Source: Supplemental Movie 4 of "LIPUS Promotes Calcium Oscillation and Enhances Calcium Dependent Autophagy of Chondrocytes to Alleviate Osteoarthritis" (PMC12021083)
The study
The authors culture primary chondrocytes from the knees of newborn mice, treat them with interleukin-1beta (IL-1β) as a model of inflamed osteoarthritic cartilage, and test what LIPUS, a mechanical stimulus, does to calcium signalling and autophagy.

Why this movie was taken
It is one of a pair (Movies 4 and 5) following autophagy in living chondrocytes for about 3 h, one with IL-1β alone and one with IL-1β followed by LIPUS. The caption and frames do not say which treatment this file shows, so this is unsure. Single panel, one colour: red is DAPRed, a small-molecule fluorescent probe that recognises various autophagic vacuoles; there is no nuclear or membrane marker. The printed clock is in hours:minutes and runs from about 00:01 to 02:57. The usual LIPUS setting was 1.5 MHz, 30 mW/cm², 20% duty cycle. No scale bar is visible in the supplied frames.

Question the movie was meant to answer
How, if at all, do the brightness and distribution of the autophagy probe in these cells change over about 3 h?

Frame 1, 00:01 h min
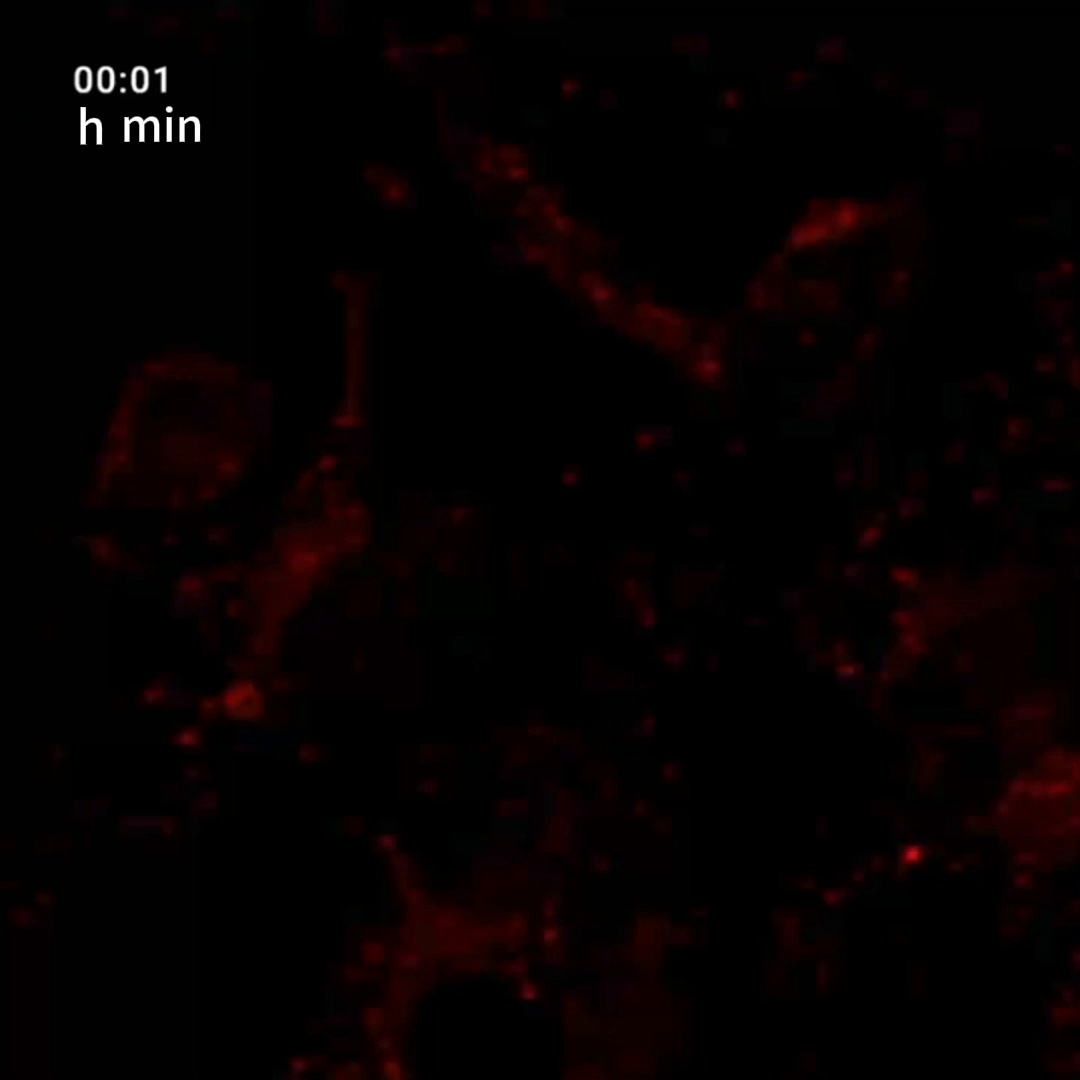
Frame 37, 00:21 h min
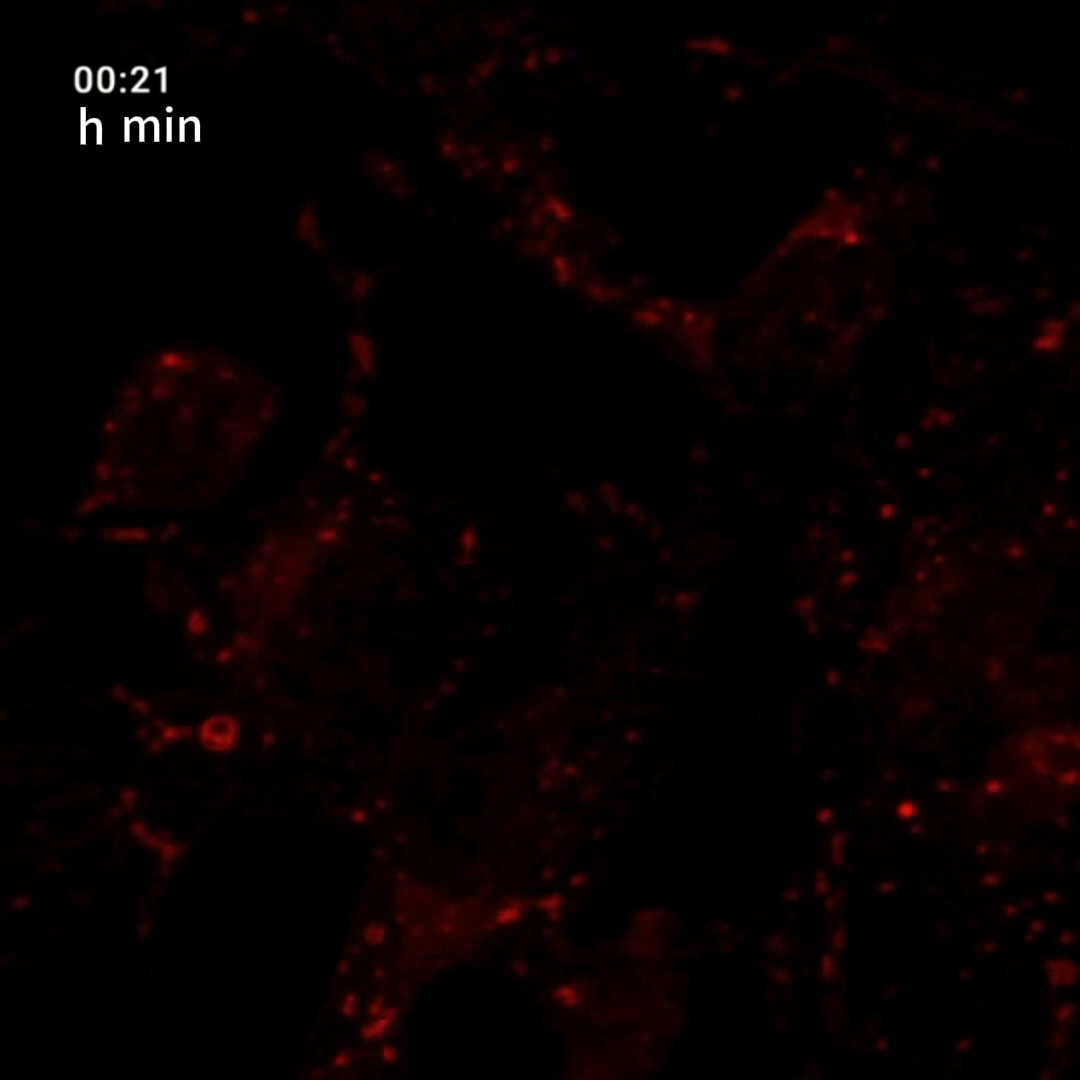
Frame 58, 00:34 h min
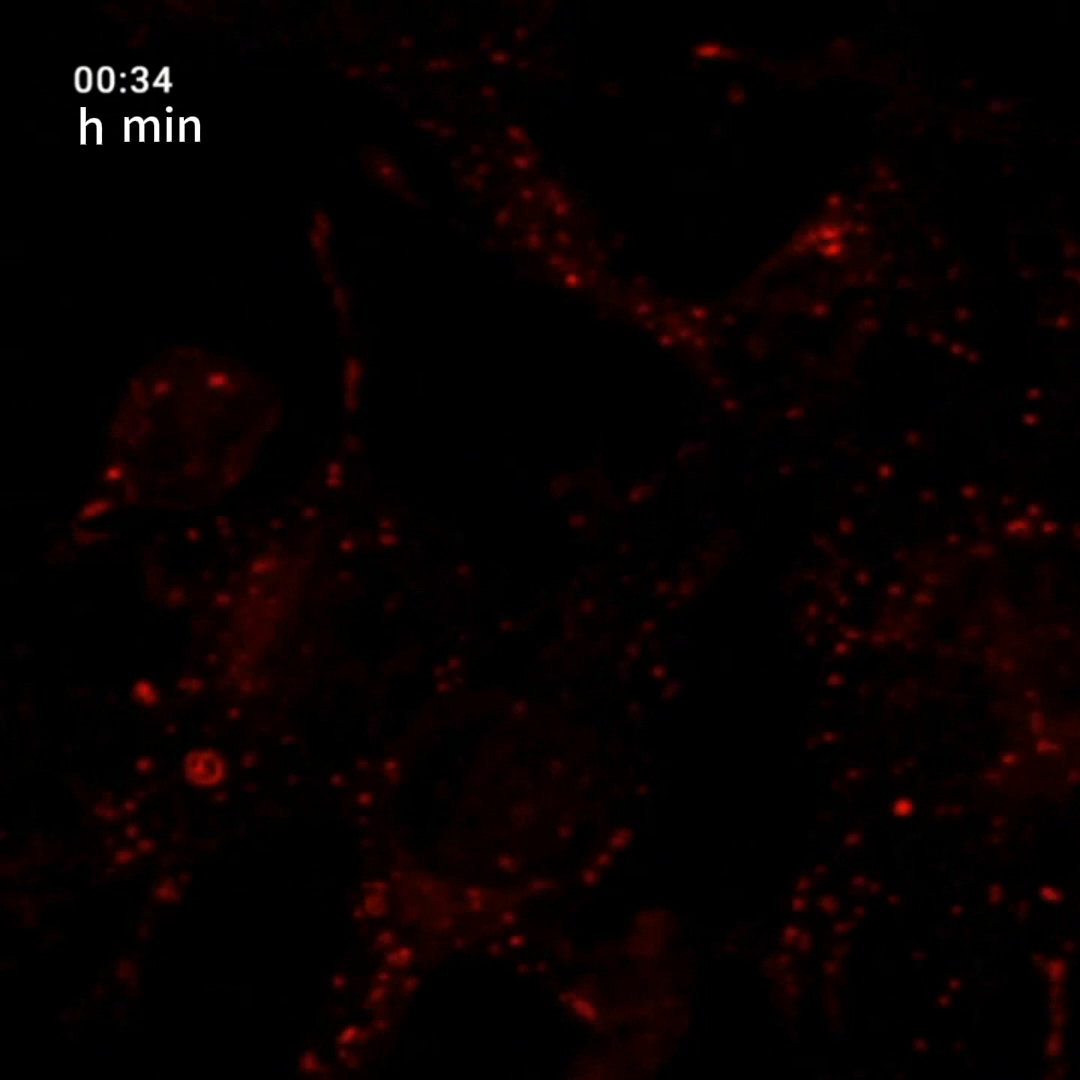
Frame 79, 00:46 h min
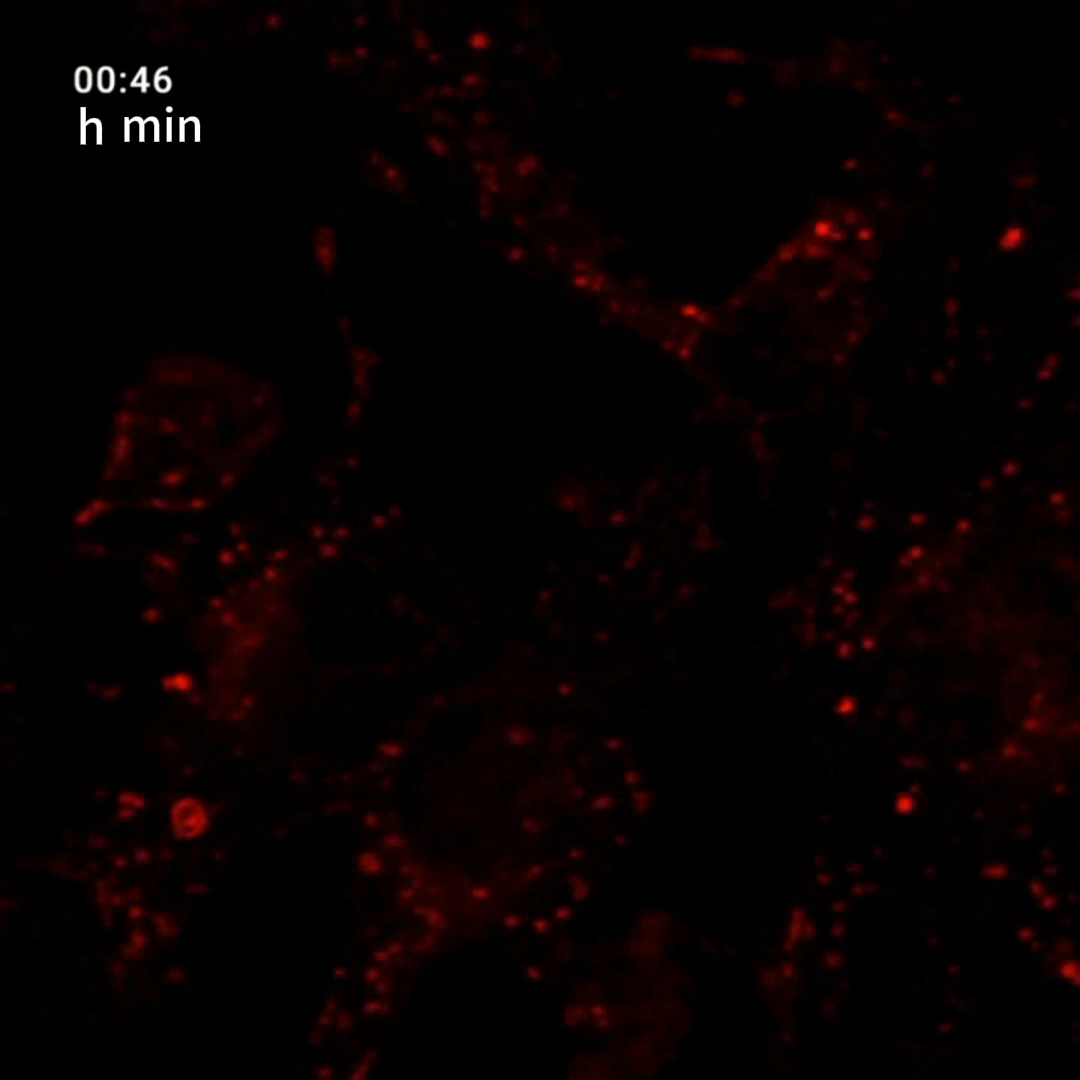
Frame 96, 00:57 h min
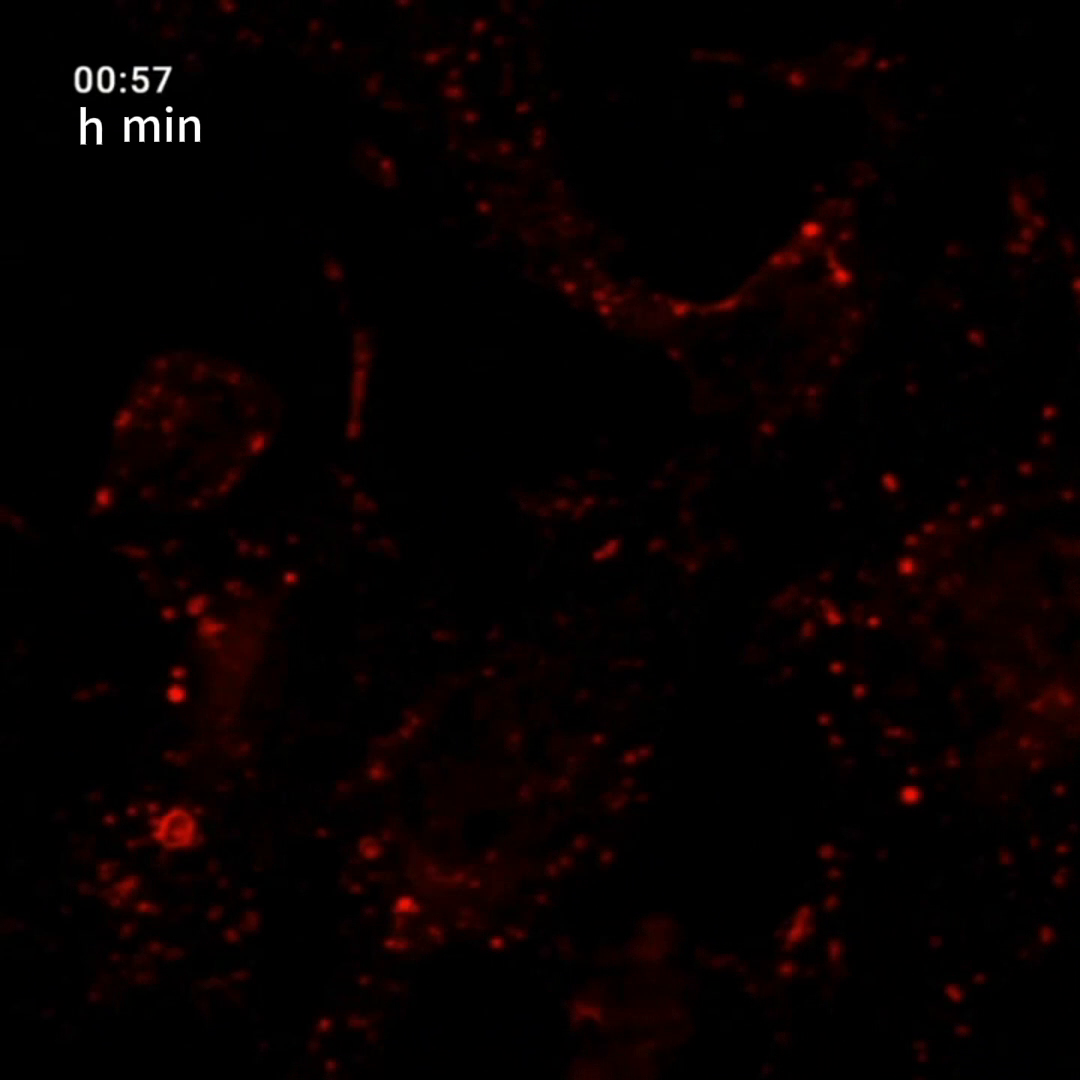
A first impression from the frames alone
A very large ring with internal structure fills in and then condenses: phagosome-like maturation rather than an ordinary autophagosome. The frames show a rimmed ring with an internal bar or spots, several times wider than the other vacuoles. It fills from about 01:05 to 01:25, then becomes a smaller, very bright sphere. It is already ring-shaped at the start, and its assembly is never seen. The order (rimmed body with visible contents, loss of internal contrast, shrinkage without resolved fusion) fits a digesting autolysosome. It fits equally well an engulfed cell fragment or apoptotic body in an LC3-decorated single-membrane phagosome, which the notes mention only briefly. If so, part of the DAPRed signal would report clearance of neighbouring debris rather than self-digestion. The core reaches the display limit, so the filling may be partly saturation, but the outer shrinkage is not explained that way.

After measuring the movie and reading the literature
One large ring-shaped compartment shrinks and brightens
In one inflamed mouse cartilage cell, a roughly 3-micrometre ring with visible contents shrinks over about two hours, fastest within some ten minutes, to a bright 2-micrometre ball, which looks like a digesting compartment maturing, but the film cannot show whether its middle truly fills or where its contents came from.

Three limits come first. This is one body, in one cell, in one movie. The tests that would name the compartment (LAMP1, pH, LC3, DNA, z-stack, raw data) cannot be run on this file. And the filling, the heart of the reader's sequence, cannot be separated from blur and clipping.

The film is the IL-1beta-only culture, as Figure 3I shows. One DAPRed body differs from all others: a ring with a bar or spots inside that change orientation. A search that recovers it found no equal in Movie 5.

What is seen: the ring enlarges from about 2.2 to 3.1 um (27.8 to 39.5 px), brightens, and from about 01:00 shrinks. Its area at half its own maximum falls from 1185 px to 939, 607 and finally 432, fastest between 01:28 and 01:38. Clipping would enlarge this measure, so the shrinkage is real. The rest of the field does not change sharpness. The body moves with its cell's haze (r = 0.97) and approaches it, from about 150 to 60 px.

What went against the reading: lumen/rim rises from 0.59 to 0.78 before clipping, but a shell with unchanging contents, merely shrinking under blur, gives 0.67-0.74 at the blur set by the sharpest puncta and up to 0.79 at slightly more. Any true filling is a small excess. Edge projections occur in 6 of 11 images from frame 127 to 162, against 3 of 15 before (p = 0.10), 0 of 15 just after and 2 of 24 late. They may be docked vesicles or tubules. A focal cap of a hollow body is not fully excluded, since filling and shrinking go together.

The best reading is a large endolysosomal or autophagic compartment that swells and then condenses (about 0.7). A size near 3 um is large for an ordinary autophagosome (established knowledge), but a phagosome, macropinosome and giant autolysosome would look alike, and no uptake, donor or DNA is seen. Phagosome identity is therefore undecided (about 0.2).

The authors do not mention the body; their panels show an unmarked blob, and the text calls this group without significant change. Images of Figure S3 could not be opened. The nearest paper opened, PMC6697732, describes autolysosomes that tubulate and stay enlarged when tubulation is blocked; PMC11581207 shows LC3 filling a phagolysosome; PMC3543453 shows chondrocytes engulfing debris. What remains new is a single live record of such a body condensing in a chondrocyte: a modest lead for labelled experiments, not a finding about DAPRed or cartilage in general.

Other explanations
(1) Phagosome with an engulfed cell fragment, the reader's favoured reading (0.2, within the 0.7). For: ~3 um, visible contents, starts away from the cell's haze and moves towards it; chondrocytes can engulf debris (PMC3543453). Against: 0 uptake events and no donor fragment seen, no DNA or LC3 signal; a giant autolysosome or macropinosome would look the same.
(2) Apparent filling from shrinkage under blur, then clipping. This explains most or all of the FILLING (0.65), not the shrinkage. For: model in a check. Against: observed 0.78 is slightly above the 0.67-0.74 predicted at sigma 4.5.
(3) Tilt or focus shift, a cap of a hollow body (0.12). For: single plane; filling and shrinking do go together. Against: the rest of the field does not change sharpness and the compact state lasts 80 min. Not excludable without z.
(4) Fusion of neighbouring vesicles brings membrane and dye (contributing, 0.4). For: contacts at f85-109 (3 of 15 images) and later; swelling.
(5) Tubulation or fission as the cause of shrinkage (0.3). For: projections in 6 of 11 images, 0 of 15 after; separate bright spot at f166. Against: p = 0.10 against the earlier period, and 2 of 24 images later; docked vesicles look alike.
(6) Surface bleb or extracellular debris (0.1). Against: 3 h of joint movement ending beside the perinuclear haze. No membrane marker.
(7) Lipid droplet with stained rim (0.05). Against: internal spots, swelling.

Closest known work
Nearest, opened at passages: PMC6697732, autolysosomes tubulate during lysosome reformation and stay enlarged when this is blocked. Same: large degradative bodies whose size depends on membrane removal. Differs: starved NRK cells, LC3/LAMP1 markers, no ring with contents, and tubulation is not established here.
PMC11581207 (opened at passages): an LC3 orthologue fills the C. elegans polar-body phagolysosome after the corpse membrane breaks. Differs: known cargo, genetic markers; filling is not established here.
PMC3543453 (opened at passages): CD163+ chondrocytes engulf dying cells and debris, more with TNF-alpha. Differs: no vacuole maturation, no DAPRed.
PMC5947577 (opened at passages): sister dyes DALGreen and DAPGreen mark autophagic membranes. Differs: not DAPRed; no phagosome test in the passages read.
Not opened (search results only): PMC10373127, PMC7773396, PMC10002637, PMC9592609.
Left as new: one live record in a chondrocyte of a ~3 um DAPRed ring swelling and then condensing.

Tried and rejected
My earlier claim that the lumen fills at nearly constant outer size did not hold: it came from a fixed-threshold area that rises with brightness; area at half the body's own maximum falls throughout. The claim that shrinkage takes only ~10 min was narrowed to its fastest stretch. The claim that projections mark the shrinkage was weakened (p = 0.10 against the earlier period; 2 of 24 late images). A first blur model was replaced by one matched to starting size and ratio, with blur bounded from puncta. Tracking locked to a neighbour in f1-25, fixed in a check. Haze tracking contaminated by the body, redone masked. First ring search gave no output, repeated. A crescent 'ring' at f95 in the next cell is one image of clustered vesicles. Ten searches found no report of this sequence in chondrocytes, which is not proof of absence.

